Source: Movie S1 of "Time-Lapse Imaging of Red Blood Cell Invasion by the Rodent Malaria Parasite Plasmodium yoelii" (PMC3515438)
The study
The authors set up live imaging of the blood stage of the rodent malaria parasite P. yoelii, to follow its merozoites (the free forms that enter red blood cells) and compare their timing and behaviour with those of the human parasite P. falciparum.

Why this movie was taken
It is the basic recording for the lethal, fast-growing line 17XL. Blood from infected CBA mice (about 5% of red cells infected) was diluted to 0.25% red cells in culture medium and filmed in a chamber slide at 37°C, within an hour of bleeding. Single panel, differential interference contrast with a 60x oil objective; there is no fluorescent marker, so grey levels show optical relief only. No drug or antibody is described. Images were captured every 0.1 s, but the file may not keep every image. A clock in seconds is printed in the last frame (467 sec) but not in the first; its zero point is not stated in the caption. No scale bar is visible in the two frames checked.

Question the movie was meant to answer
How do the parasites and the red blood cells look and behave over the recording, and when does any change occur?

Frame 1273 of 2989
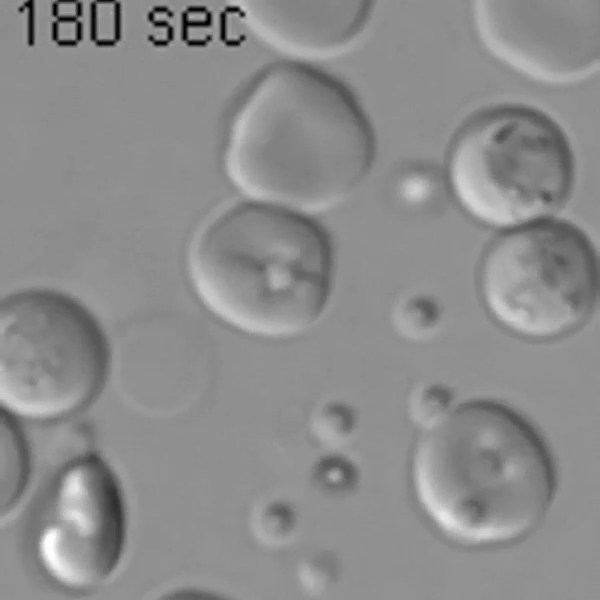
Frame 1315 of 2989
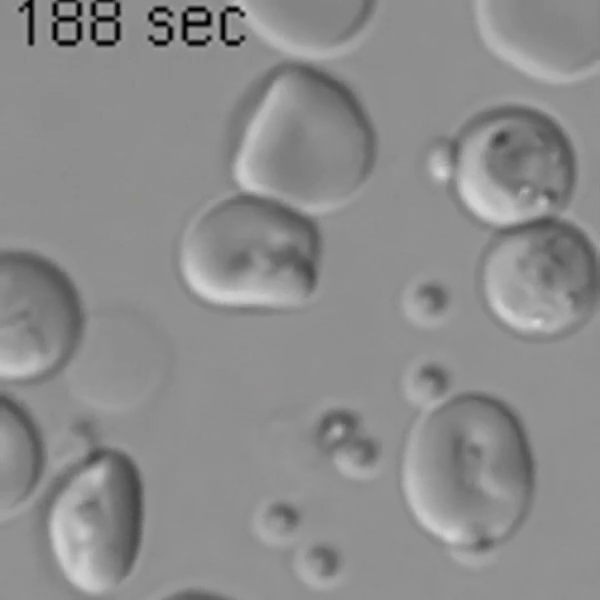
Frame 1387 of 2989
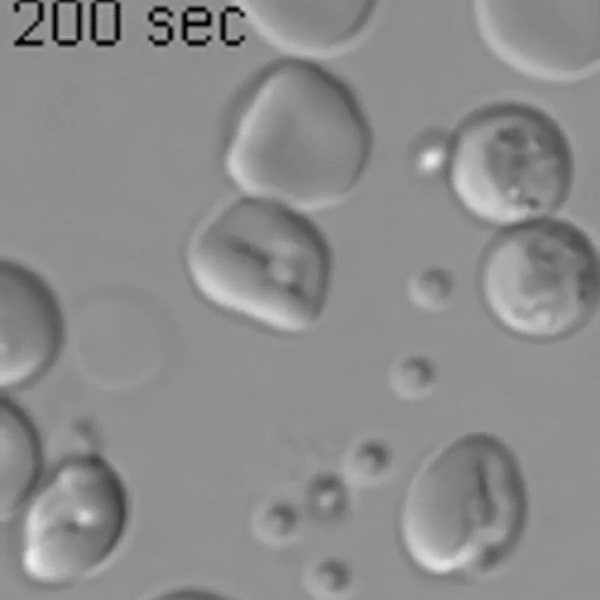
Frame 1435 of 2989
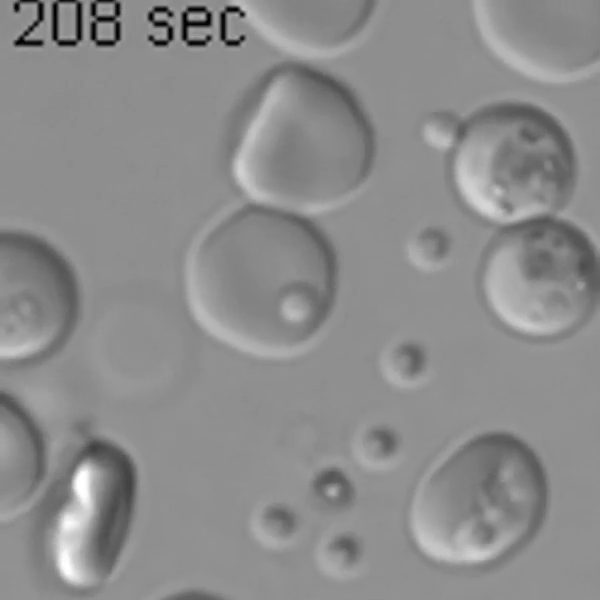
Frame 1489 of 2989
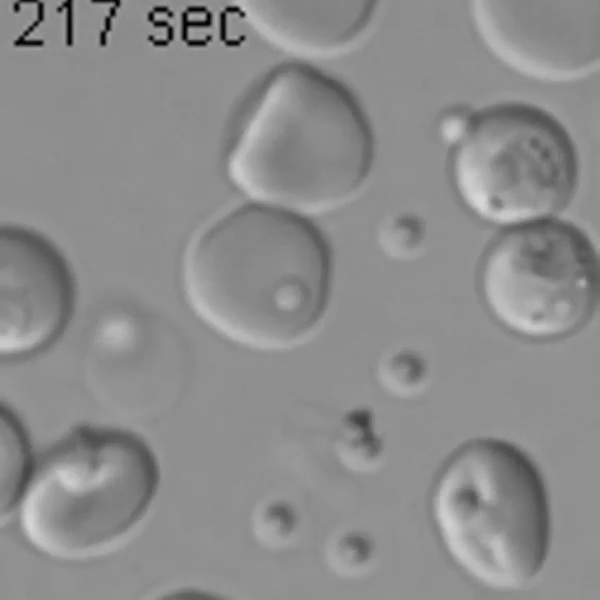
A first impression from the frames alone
Two touching cells run the same sequence: deform, relax, lose the merozoite, then crenate. Seen: the central cell is creased at 179-205 s and smooth by 206-208 s. Its merozoite is sharp at 208-217 s, a speck by 225 s, and the cell is star-shaped by 257 s. The upper cell is folded at 381 s, still creased at 396 s, smooth with a ring-like body by 410-412 s, has almost lost that body by 424 s and is spiky by 452-467 s. Inference: each was probably invaded end-on after relaxing. A merozoite surrounded by haemoglobin-rich cytoplasm may lose optical contrast. If it had only slipped under the cell, a dark body might be expected, and none is resolved. Two cells is a small sample, and no crossing is seen.

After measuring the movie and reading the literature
Two neighbouring red cells invaded in turn
Two touching red blood cells each buckle, smooth out, lose sight of the malaria parasite on them and then turn spiky, which is the ordinary invasion sequence the source paper already describes and illustrates with one of these two cells.

No crossing of the membrane and no later ring stage can be seen in these two cells, so entry is inferred. With that limit, the first reader's account holds in 2 of 2 named cells.

The central cell carries a merozoite on its face at 178 s, is creased until about 205 s and is smooth by 207 s. The merozoite shrinks from 218 s and is a faint patch by 226 s. Its tracked contrast drops from about 8-11 to 2.3-3.1 grey levels, still a little above plain cytoplasm, while a free merozoite does not fade. The cell narrows, is a star by 256-261 s and loses its spikes at 375-379 s. The upper cell is touched at about 375 s, deforms from 379 s and is smooth by 406-409 s. Its body fades in place at about 416-425 s, and corners appear at about 430 s.

Invasion is the best explanation. Attachment and spiking times fit Table S1. One interval fits less well: smooth to faint takes about 16-23 s, at or below the paper's 22 s minimum, perhaps because the endpoints differ. The missing side view comes from Movie S2, in one cell: a merozoite attaches at the rim, the cell creases and smooths, the merozoite moves inward and fades, and the cell turns star-shaped and later round. Two other cells count against fading as a general sign. A second S2 cell keeps its body visible and creases rather than forming a star, and a P. falciparum cell in S3 turns spiky with a round body still visible. A refractive-index match as the cause of fading is untested.

Slipping away, focus drift and medium-driven crenation fit poorly. Spiking without entry is known under cytochalasin D and is unlikely here but not directly excluded.

None of this is new. The nearest paper is the source itself: Fig. 2A is this central cell, with panels from 0 to 120 s matching clock times 178 to 298 s, and Fig. 4E shows it again at 180 s. The 252 s panel of Fig. 2A does not match the movie at 430 s, which I could not resolve. The same order is described in P. falciparum and P. knowlesi. What remains is one more example, the upper cell.

The central cell recovers just as the upper cell is touched, but its outline was already growing before contact. The finding is accurate and ordinary.

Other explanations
1. Merozoite drifted off or slipped under the cell (about 0.03 central, 0.05 upper). For: face-on view only. Against: it fades in place with no departing body or dark defocused body. The dark merozoite at the junction arrives while the first is still visible on the central cell.
2. Focus drift (about 0.01). Against: cell outlines stay sharp and a free merozoite keeps its contrast.
3. Echinocytosis triggered by an attached, blocked merozoite, known for cytochalasin D in P. falciparum (PMC4344246) (about 0.03). Against: no inhibitor is described, and the merozoite fades before spiking in 2 of 2 cells. Not excluded by a direct test.
4. Medium-driven crenation (under 0.02). Against: the two cells spike about 180 s apart and the central one recovers.
5. Coupling between the touching cells (about 0.03). For: central spikes vanish within seconds of contact on the upper cell, and in S2 an echinocyte also changes while its neighbour is being deformed. Against: central outline is already growing by 370 s, before contact at about 375 s; its spiky phase has the usual length.

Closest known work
Nearest: PMC3515438 (source, opened): same sequence, same movie, same central cell. Left over: only the second, neighbouring cell as a separate example, which is not a new phenomenon.
PMC4344246 (P. falciparum, passages opened): pre-invasion deformation, internalisation, stellate cell 20-60 s later in most but not all invasions; credits Dvorak 1975 for P. knowlesi. Differs in species and faster entry; adds echinocytosis without entry under cytochalasin D.
PMC10393984 (P. knowlesi, passages opened): deformation, apical fusion, internalisation, usually echinocytosis.
PMC8206130 and PMC6033891: search hits only, not opened.

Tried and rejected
Fixed-region texture traces are confounded by merozoites and edges crossing the region. A fixed 24 px region for merozoite contrast caught the cell edge; replaced by a tracked 12 px region with plane removal. That tracker failed on the S2 positive case, locking onto the rim, so S2 rests on frames. In the late upper-cell window the free-merozoite control was unusable, ranging from 2.9 to 13.4 as other bodies crossed. Upper-cell segmentation was dropped. The lower-left and lower-right cells deform repeatedly without forming stars, but keep attached bodies and become rounder, so they are not clean negative controls. My earlier statement that S3 fading was unchecked is replaced: it was checked and is not supported.

